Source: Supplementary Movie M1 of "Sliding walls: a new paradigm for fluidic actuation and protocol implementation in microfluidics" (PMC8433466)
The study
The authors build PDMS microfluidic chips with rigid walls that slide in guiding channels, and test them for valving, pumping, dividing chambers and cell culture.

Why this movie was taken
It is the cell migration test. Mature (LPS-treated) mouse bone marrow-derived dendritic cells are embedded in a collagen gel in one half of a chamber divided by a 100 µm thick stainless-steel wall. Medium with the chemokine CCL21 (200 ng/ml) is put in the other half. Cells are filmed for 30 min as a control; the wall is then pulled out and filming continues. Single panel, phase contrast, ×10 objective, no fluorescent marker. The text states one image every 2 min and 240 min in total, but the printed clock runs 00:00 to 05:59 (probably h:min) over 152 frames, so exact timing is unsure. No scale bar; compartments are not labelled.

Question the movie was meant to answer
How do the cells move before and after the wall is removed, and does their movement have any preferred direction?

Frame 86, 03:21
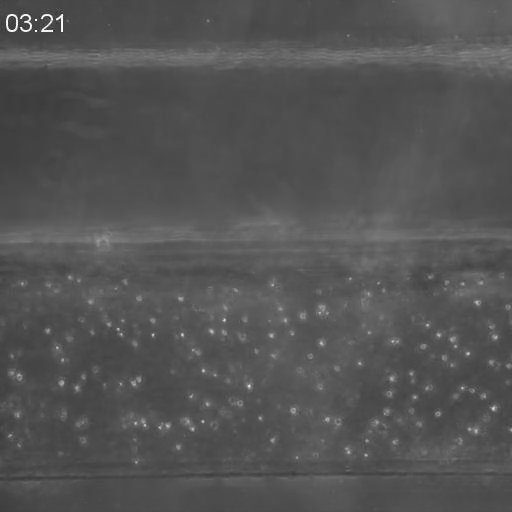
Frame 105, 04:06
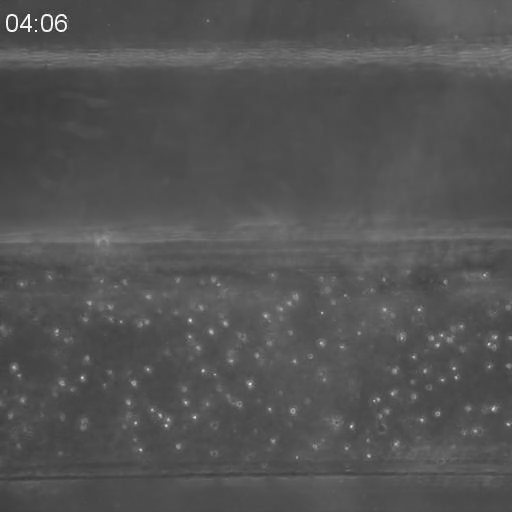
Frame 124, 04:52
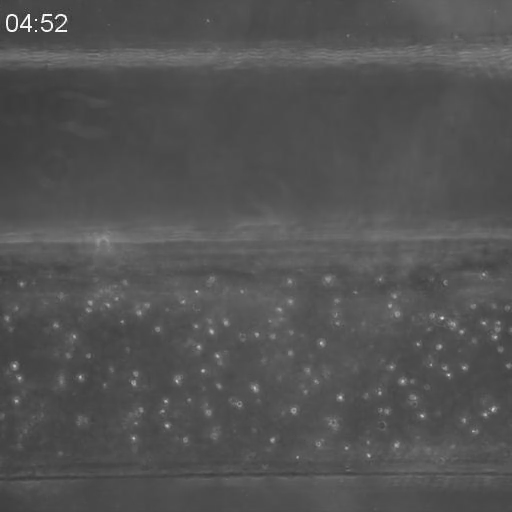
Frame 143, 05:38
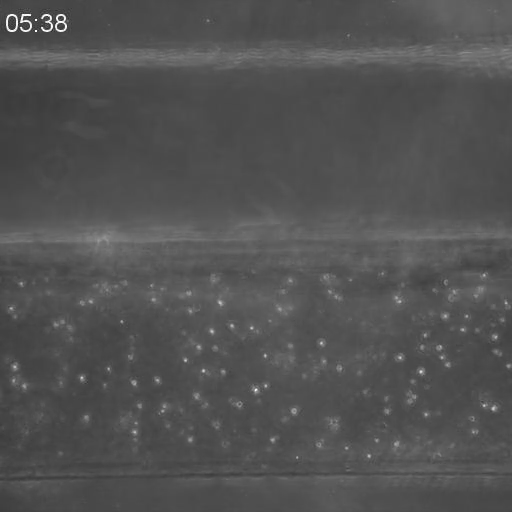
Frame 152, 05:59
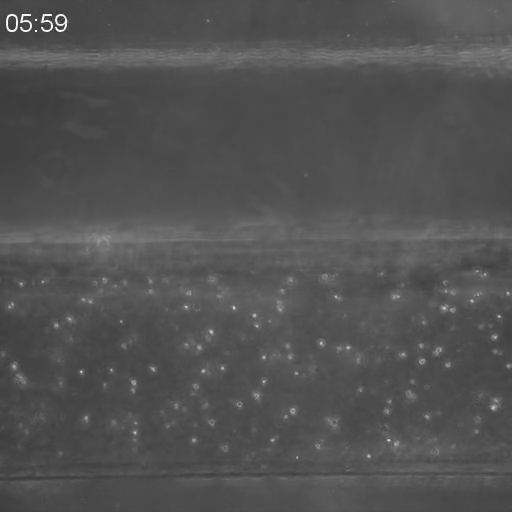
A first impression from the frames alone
Late-arriving cells stall along a common line short of where earlier cells reached. From about 04:45 to 05:59 several separate runners slow and stop at nearly the same distance from the opening, forming a loose row parallel to it. By eye the row lies two to three cell diameters deeper than the outermost stationary cells, and deeper than some arrivals at about 03:02-03:23. At least two columns can be followed creeping up to this line and holding there from about 05:16-05:28. The notes describe arrivals leaving focus and no compact front, but not a shared stopping distance. Possible causes (inference): a sloping gel meniscus, so the edge differs with depth; a skin of collagen compacted by the wall; crowding behind earlier arrivals; or loss of guidance near the source through CCR7 saturation or desensitisation. The last would be the most interesting, since CCR7 is known to desensitise.

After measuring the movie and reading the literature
No real late stop line in crawling cells
Some immune cells crawling toward a chemical attractant do pause near the edge of their gel late in the film, but their resting places are scattered rather than lined up, and this small sample shows no clear sign that late cells stop shorter than early ones.

What could not be tested comes first. This is one movie, without depth, chemokine imaging or receptor block, so no cause of stopping can be established. The one direct test of the explanation I first favoured, a fixed uneven gel edge, came out against it: only 3 of 22 late pauses lie within 4 px of the local optical step, no better than shuffled positions (p=0.97).

The reader saw late dendritic cells halting in a row parallel to the opening and short of earlier arrivals. Individual stops are real: late in the film single cells rest at y 291-298, two to four cell widths deeper than the outermost cells at y 273-284. The stage did not drift.

The common line is not established. The 22 late pauses spread over about 40 px, and the fullest 8-px strip holds 8 of them (p=0.45), although the same test recovers an injected row of ten cells. Nor is the strip a special trap: 8 of 22 early and 6 of 19 late entrants paused there, against 9 of 18 and 5 of 15 in gel deeper down.

That late cells fall short is not shown either. Given 20 frames after crossing y=308, early cells reached the outermost zone, held or were lost in the ratio 7/4/7, and late cells 5/6/2 (p=1.00). Their farthest points had medians of y 290 and 291 (p=0.59). At least four late cells can be watched passing the line.

Some measurements lean the other way. Late pauses are deeper in the raw comparison (p=0.001-0.006), though 9 of 22 resume and 7 run into the end of the film. Fewer late entrants paused in the outermost zone (1 of 7 against 10 of 20). Starting from y=298, late reach is lower but not significantly (p=0.27). With so few late cells, a modest shortfall remains possible.

An uneven edge may still shape where cells stop: a faint step lies near y 290-297 on average, the pre-removal boundary was curved, and Fig. 4d's depth colours suggest to me a sloped face in another slab. This is inference. Crowding is possible for a few cells. Receptor desensitisation is untested and a poor fit, since a published model predicts lost direction rather than a halt.

The source paper reports attraction to the interface and plots origin-aligned paths only. The nearest opened study, PMC9234131, compares directionality by distance from CCL21. I conclude that the late stop line is most likely a pattern picked out by eye.

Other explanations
Uneven or sloping gel edge, or lip of the wall groove (about 35% as a contributor to where cells stop; about 10% as the cause of a true late line). The direct test came out against it: late pauses do not follow the local optical step column by column (3 of 22 within 4 px; spread no smaller than shuffled, p=0.97; rho -0.57), nor the pre-removal dark line (0 of 22 within 4 px, p=0.57). Early pauses correlate with the step (rho 0.59, n=21) but are no tighter than shuffled (p=0.39). For: on average the step is near y 290-297, the pre-removal line is curved, y 266-287, and Fig. 4d's colours suggest a sloped face in another slab (my reading). 

Crowding behind earlier cells (about 15% as a contributor): some late cells sit behind others, e.g. x=283; no compact layer, and x=398 has nothing resolved ahead. 

Compacted collagen skin (about 10%): untested; at least four late cells pass. 

CCR7 saturation or desensitisation (about 4%): untested; a model predicts loss of direction and turning, not a halt, and late cells pass the line.

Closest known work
PMC9234131 (opened, passages) is nearest: human monocyte-derived dendritic cells in 3D collagen with labelled CCL21; steep gradient (half-distance about 128 µm at 3 h), directionality compared by distance from the source. Same ligand and matrix type; different cells and chamber; no arrest line in the passages read. 

PMC6797211 (opened, passages): simulation in which receptor saturation weakens direction and increases turning; relevant to the desensitisation rival. 

PMC9395945 (opened, passages): bone-marrow dendritic cells need a stable spatial CCL19 gradient; adherent assay, no gel edge. 

PMC8433466 (source, opened, passages): same experiment, attraction only. 

Six searches showed no paper on a late stop line. Nothing is left as new, since the line itself is not established.

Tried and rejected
My first explanation, that late cells stop on a fixed optical edge, was tested column by column and came out against; now only a possible contributor. 

Stage drift: negligible. 

First stop-position plot suggested a late shift, but many late stops are cut by the last frame. 

Raw pause comparison (p=0.001-0.006): real as a number, not accepted as stalling, because 9 of 22 late pauses resume and late cells have less follow-up. 

Right half alone: slow at y 284-296 in frames 107-129 (0.10-0.25 px/frame, 2-4 tracks), but 1.28 at y 284-290 in frames 130-152 (3 tracks). 

The tracker put the x=333 late cell at y 277; by eye it merges with a resting cell, so its end point is uncertain. 

Cannot be run: depth of each cell, gel edge in z, gradient shape, CCR7 block, replicate movie.

